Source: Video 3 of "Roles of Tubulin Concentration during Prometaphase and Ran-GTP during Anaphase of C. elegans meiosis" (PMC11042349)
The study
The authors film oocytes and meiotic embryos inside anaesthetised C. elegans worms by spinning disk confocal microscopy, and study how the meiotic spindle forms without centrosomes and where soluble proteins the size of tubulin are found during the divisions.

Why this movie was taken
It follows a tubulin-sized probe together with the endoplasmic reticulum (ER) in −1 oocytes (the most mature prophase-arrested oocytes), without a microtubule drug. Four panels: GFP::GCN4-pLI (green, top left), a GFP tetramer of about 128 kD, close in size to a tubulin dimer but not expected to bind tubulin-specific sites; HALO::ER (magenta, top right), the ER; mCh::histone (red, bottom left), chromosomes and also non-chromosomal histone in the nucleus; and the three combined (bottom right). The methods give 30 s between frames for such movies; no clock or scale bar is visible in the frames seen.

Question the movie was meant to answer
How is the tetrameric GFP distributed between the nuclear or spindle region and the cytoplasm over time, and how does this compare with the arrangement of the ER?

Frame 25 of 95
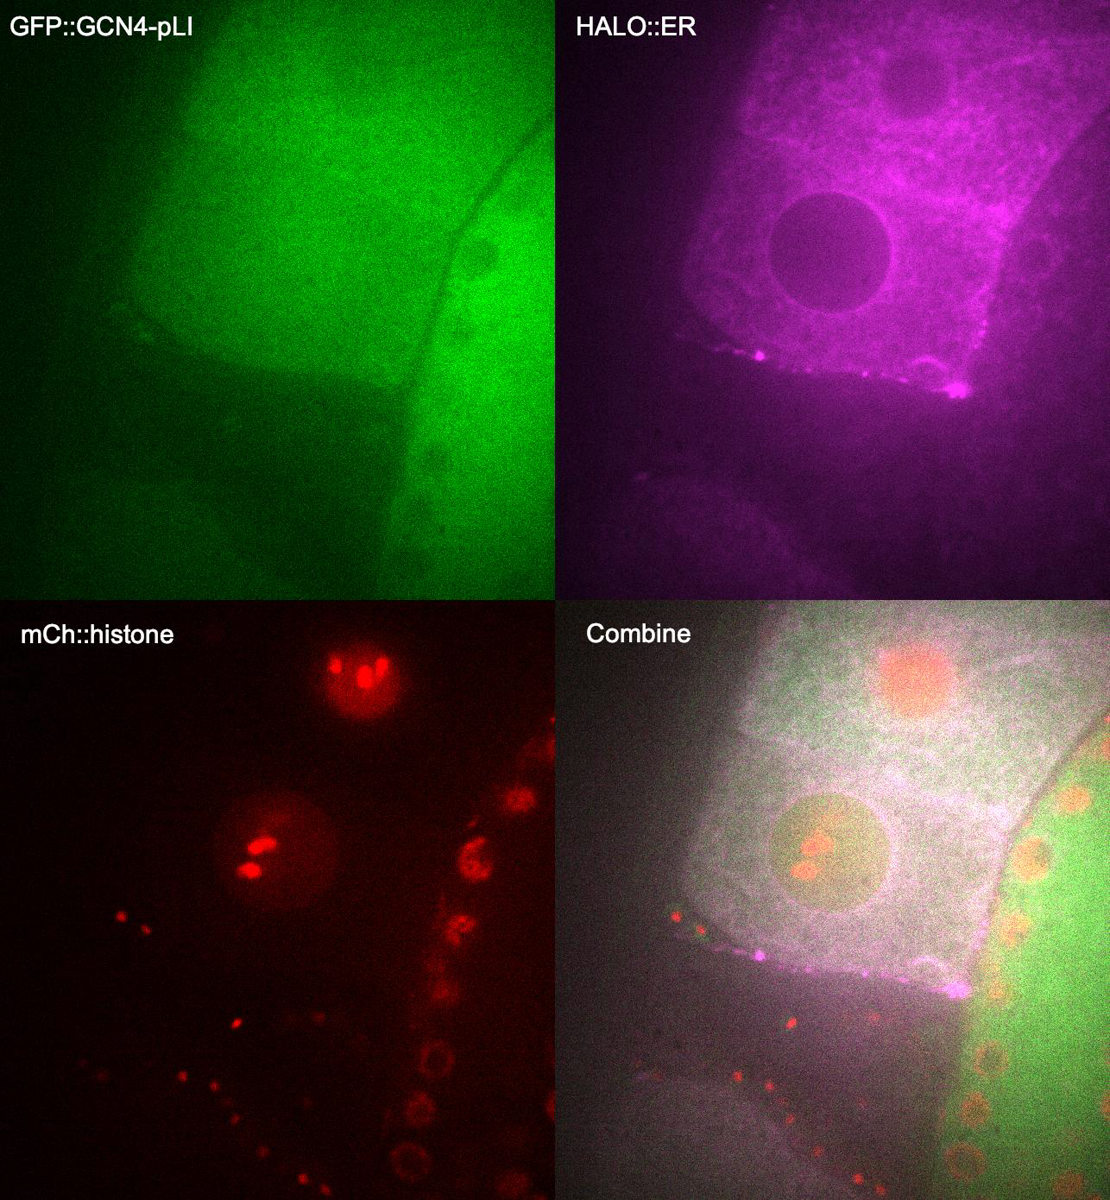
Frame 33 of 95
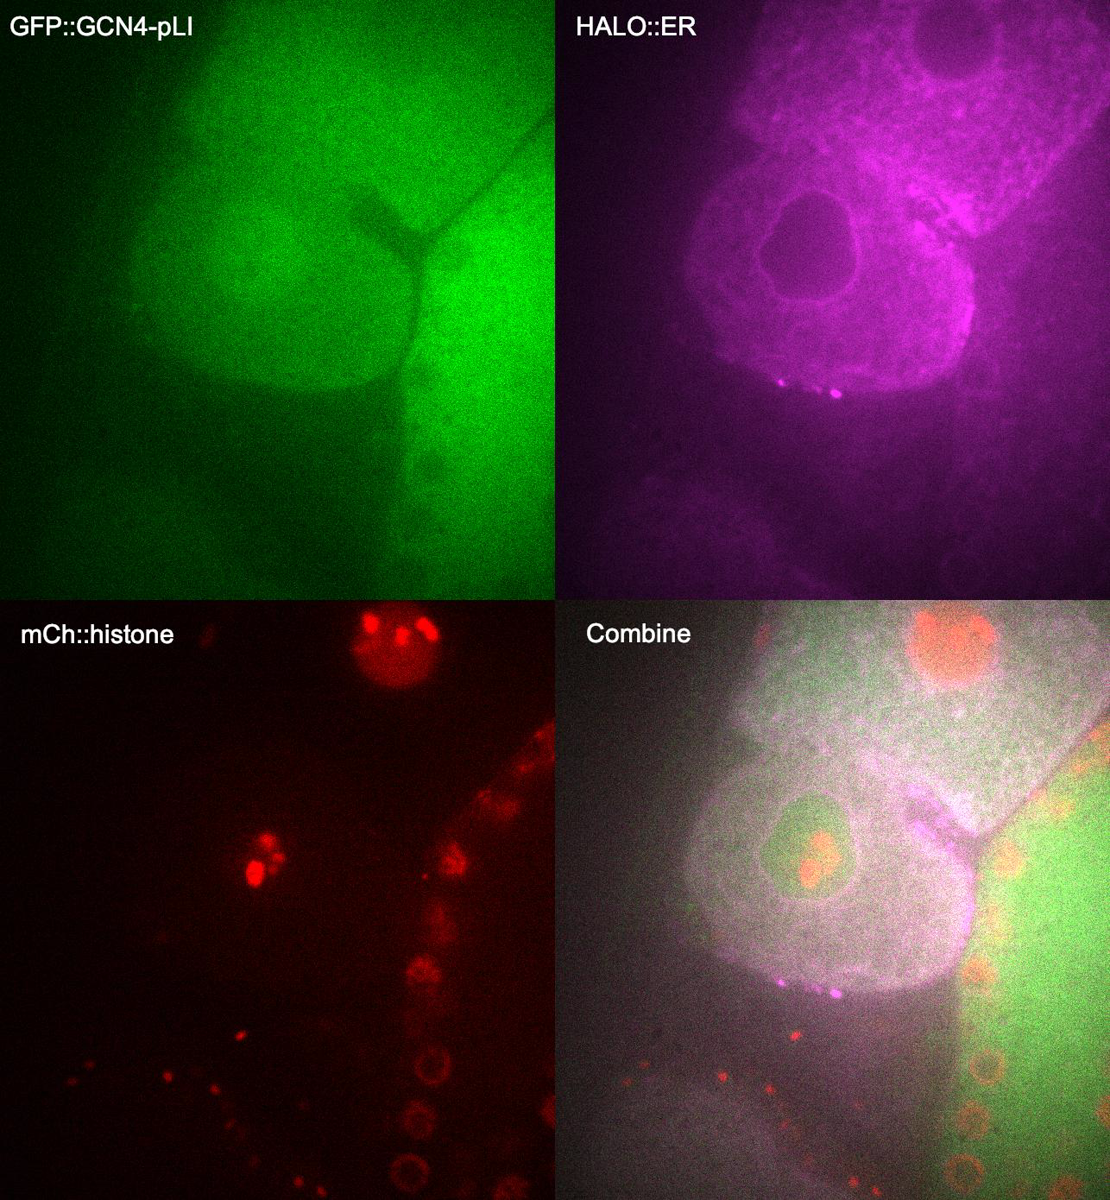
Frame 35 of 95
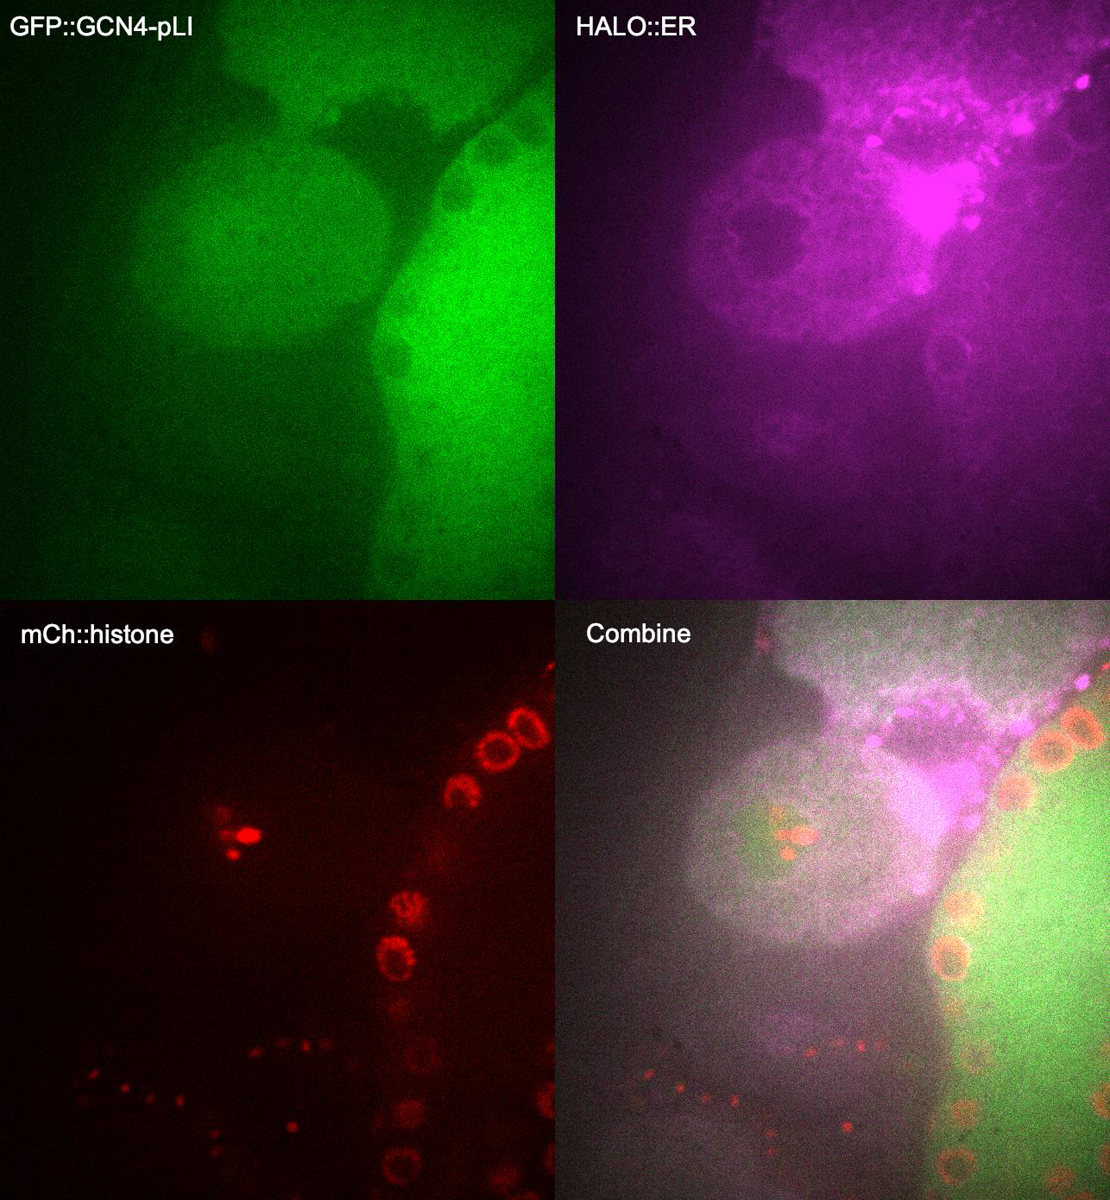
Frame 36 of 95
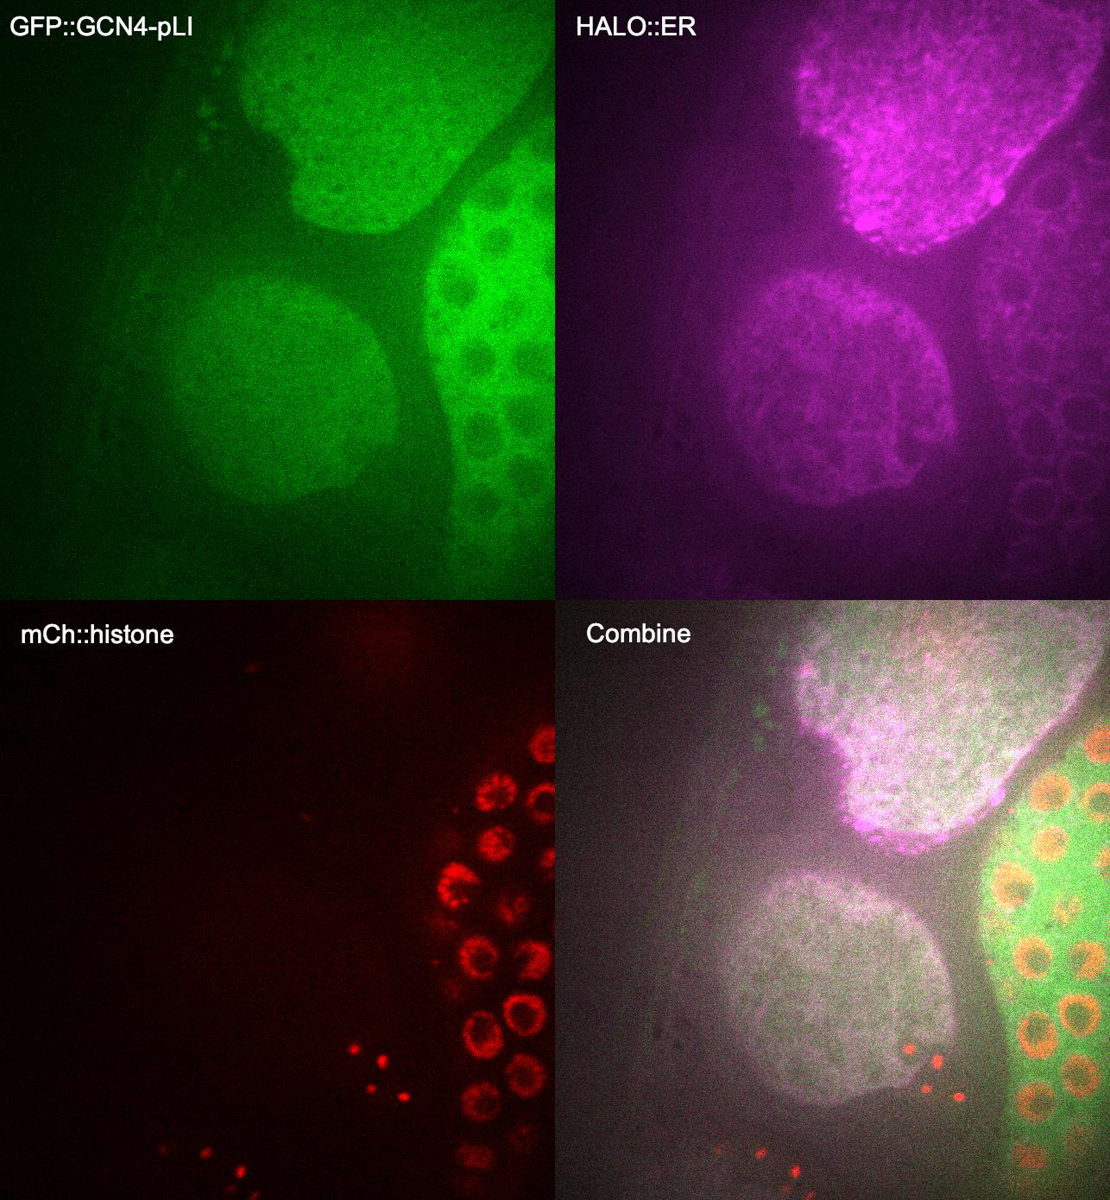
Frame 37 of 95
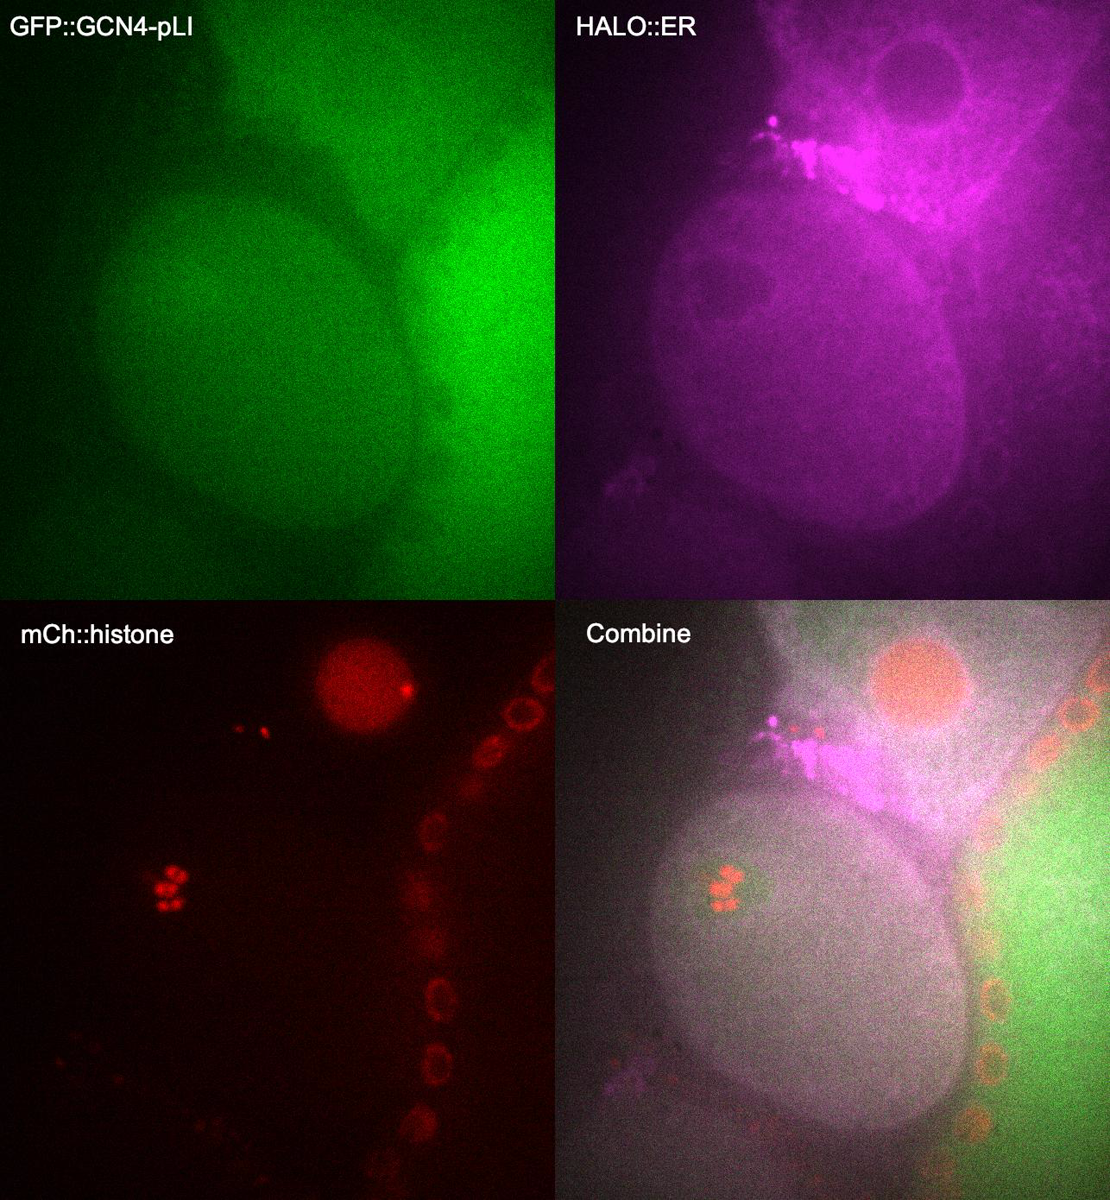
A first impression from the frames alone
Nucleus exchanges histone and tetramer minutes before its ER outline breaks up, and the tetramer overshoots the ooplasm. Seen: free histone falls steeply between frames 22 and 25 and is almost gone by 27, while the ER marker still draws a closed circle through about frame 30. Over the same interval the tetramer goes from slightly dimmer than the ooplasm to visibly brighter at frames 27-33. Simple mixing would stop at equality. Inference: pore complexes or small gaps open first, and the ER-poor interior then offers more accessible volume per unit space. Weak binding or active import could also give an excess. The movie therefore separates permeability from membrane fragmentation.

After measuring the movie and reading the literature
Nucleus leaks before its membrane outline changes
In one filmed worm egg cell, the nucleus let one protein out and a large protein in, ending with more of the latter than the surrounding cytoplasm, while its membrane outline still looked closed in the plane filmed; the source paper already reports the protein exchange in ten egg cells.

At the end of prophase arrest the worm oocyte dismantles its nuclear barrier. The first reader noticed that the nucleus loses free histone and gains a 128 kD GFP tetramer while its ER outline looks closed, and that the tetramer ends brighter inside than out.

What could not be tested comes first. There is one breakdown, in one plane, every 30 s. My ring measure never met a known hole, so small ER gaps, or large ones elsewhere, are not excluded. Nothing here tests binding.

Within those limits the observation stands, in 1 of 1 oocyte. Free histone falls from 113 grey levels at frame 18 to 33 at frame 25 and 15 by frame 29. The gradient-corrected tetramer ratio sits at 0.98-1.00 to frame 17, then 1.06 at frame 22, 1.16 at frame 30 and 1.24 at frame 34. Control nuclei reach 1.00-1.02 at times, so the first small rise at frames 18-21 is not secure; from frame 22 the excess is above every control. The ER rim looks closed to frame 30 and ruffled but continuous to frame 34, although its contrast drops about 18% during histone loss. The outline is then remodelled into an ER-free spindle zone, seen to about frame 70; GFP ratios in that zone were too inconsistent to use.

The one mitotic nucleus I measured behaves alike: GFP rises to 1.19-1.25 as histone halves inside a standing ER ring. The unpolymerised-tubulin movie shows the exchange without ER, from a baseline already above 1. Two other opened movies contain no breakdown.

The best reading is loss of the permeability barrier while ER sheets remain, plus more accessible volume inside. The first part is seen as far as one plane allows. The second is inference, and the paper's own charge variants, monomer and ribosomal protein speak against volume exclusion alone.

The finding is not new. The paper defines GVBD as fenestration shown by histone leakage, notes that diffusion should stop at equality, draws volume exclusion, and plots histone and tetramer together in ten oocytes. Its Fig 5D shows a closed ER ring at GVBD. Permeability before rupture is described as general, and a persistent fenestrated ER envelope is stated for this meiosis.

What is left is a lead: the ER ring contracts from radius 60 to 50 pixels while enrichment keeps rising, in one oocyte, with z movement and ovulation not excluded.

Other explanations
1. Weak or charge-dependent binding/partitioning in nucleoplasm: 30-35%, alone or with volume exclusion. FOR: narrow charge dependence. AGAINST: the paper cites equal tubulin mobility inside and outside in S2 cells (Schweizer 2015, not opened). Not tested here.
2. ER gap in another plane or below resolution before histone leaves: 15-20% for a large gap; small fenestrations are fully compatible with the data. FOR: one plane, 30 s, insensitive ring measure, 18% drop in ring step. AGAINST: no rise of ER inside until f32.
3. Active import: 5%. AGAINST: histone leaves at the same time; NPP-6/LMN-1 leave the envelope at GVBD.
4. Artefact: under 5% for the excess after f22; cannot be excluded for f18-21, where control nuclei reach 1.00-1.02. Repeated frames not found.
5. Shrinkage concentrating the tetramer: unlikely for f22-26 (1.06 to 1.11 at constant 60 px radius); not excluded as a contributor after f27.

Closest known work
Nearest: PMC11042349 (opened), same movie and same claim, N=10 traces in Fig 4B; what differs is only that ER closure is not plotted frame by frame.
PMC11222656 (opened, passages): published version, same statements.
PMC12495482 (opened, passages): states a fenestrated sheet-like ER envelope continues around the C. elegans meiotic spindle, excluding membranes; no tetramer kinetics in the passages read.
PMC7028370 (opened, passages): NEBD begins with partial permeabilisation while overall envelope structure is intact, then rupture; starfish.
PMC10355831 (opened, passages): C. elegans zygote, stepwise pore disassembly leads to permeabilisation independently of lamina depolymerisation.
PMC2172766 (Lenart 2003): tried, not available.
Left as new: at most the contraction of the leaky ER ring, in one oocyte.

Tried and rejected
Gradient or drift as cause of the excess: rejected from f22 on, not for f18-21. Repeated frames: none found. Low ring scores at f33 and f35 as real gaps: judged a circle misfit from the images, not independently measured. Shrinkage as cause of the early excess: rejected by timing. Spindle-stage GFP ratios (f35-89) were inconsistent, 0.93-1.19, including 0.93-0.95 at f38-40 when an ER-free zone was present, so they do not support continued enrichment and were not used. Contraction in media-7: untestable. No paper on nuclear contraction at GVBD found in two searches.

